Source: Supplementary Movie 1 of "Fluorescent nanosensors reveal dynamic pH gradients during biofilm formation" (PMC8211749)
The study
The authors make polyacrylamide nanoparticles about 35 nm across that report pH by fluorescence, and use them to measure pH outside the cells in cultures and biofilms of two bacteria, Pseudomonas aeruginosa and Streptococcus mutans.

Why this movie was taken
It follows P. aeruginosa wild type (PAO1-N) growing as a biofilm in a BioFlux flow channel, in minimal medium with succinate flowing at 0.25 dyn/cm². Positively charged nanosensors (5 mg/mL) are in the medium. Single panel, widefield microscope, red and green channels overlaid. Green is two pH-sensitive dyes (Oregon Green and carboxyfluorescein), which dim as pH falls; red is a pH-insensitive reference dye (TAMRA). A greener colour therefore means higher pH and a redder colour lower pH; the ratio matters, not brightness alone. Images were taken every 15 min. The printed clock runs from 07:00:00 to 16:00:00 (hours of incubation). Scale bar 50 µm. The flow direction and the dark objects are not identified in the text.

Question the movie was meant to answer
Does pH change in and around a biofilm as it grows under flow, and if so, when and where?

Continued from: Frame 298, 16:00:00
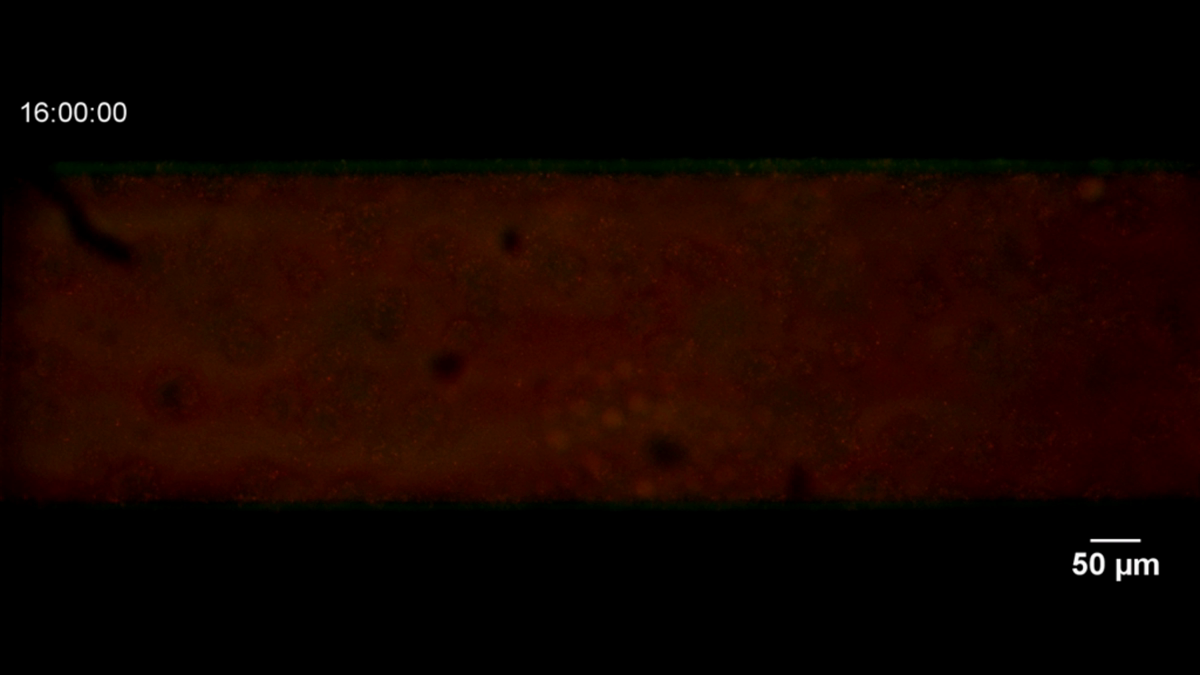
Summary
*P. aeruginosa* microcolonies convert succinate and oxygen into biomass and waste products, while flow resupplies the channel and dilutes what escapes. At 7:00 the pH-sensitive/TAMRA ratio was nearly uniform, with dozens of faint ringed colonies about 25 µm wide. By 9:15 anchored colonies had widened to about 42 µm and begun to fuse, without acidification; the early channel-wide drift came from falling TAMRA, so alkalinisation was not shown. From about 9:45–10:00 their interiors shifted toward TAMRA, fused groups first, while they were still widening, probably because acidic products accumulated faster than they escaped. The medium began to follow at about 10:45, and by 11:00–11:45 acidic plumes trailed from colonies and the inner face of the wall growth was acidic too. Width levelled off near 50–55 µm, yet the plumes lengthened, so continued metabolism probably drove the change more than expansion did. At 14:15 a higher-pH lane still wound through acidified medium, its flanks far more acidic than its core; by 16:00 it was almost gone, probably because growth upstream acidified the inflow. The acid is unidentified: respiratory CO2 and excreted organic acids are both candidates. Flow direction is inferred from the plumes.

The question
Yes: pH appears to fall in and around the biofilm, but the movie answers only partly. The order is well supported: no acidic niche at 7:00 or 9:15, acidic colonies from about 10:00, colonies, wall growth and plumes at 11:45, most medium by 14:15, and nearly the whole channel by 16:00. Early local contrast and plumes are the best evidence, because uniform bleaching cannot create them, and medium replaced within seconds should hardly bleach. The size of the drop is not answered, since the overlay carries no calibration. The final stage is least secure: the pH-sensitive signal nears the display's black floor, and on another nanosensor fluorescein goes dark near pH 4.5 (PMC9197968), so late ratios cannot be read as pH. TAMRA dims much less, so lost sensor explains little. Cell autofluorescence probably lifts the pH-sensitive channel late in colonies and in the wall rim. Widefield light also mixes colony signal with medium above and below.

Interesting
First, acidity appears at about 10:00 while colonies are still widening (about 42 µm at 9:15, 52 µm at 10:30), and widening levels off only as acidity deepens. Oxygen limitation or acid itself may slow growth, although upward growth is invisible here. Timing is fairly secure, cause speculative. Oxygen sensors, effluent analysis for organic acids, stronger buffering and altered oxygen supply would test it.

Second, plumes and fresher lanes (11:45, 14:15) place neighbouring colonies in different chemical conditions, so upstream colonies may alter downstream physiology. I am confident of the pattern, not of its consequences. Reversing flow, changing its rate, and imaging metabolic reporters would test both.

Third, sensor puncta sit almost only in colonies until about 10:00, multiply there, and from about 10:45 also spread over the surface between them. Elsewhere, positively charged dextran concentrated about threefold in P. aeruginosa microcolonies (PMC6841743), yet these colonies are dim between puncta, so sensor binding may be patchy. It may be marking matrix or eDNA, or simply aggregating. My confidence in binding is moderate, in its target low. DNase treatment, matrix mutants, neutral sensors and confocal co-staining would help. A cell-free channel under identical illumination would separate aggregation and bleaching from biofilm effects, and cells without sensor would measure autofluorescence, including in the TAMRA-poor rim along the walls.

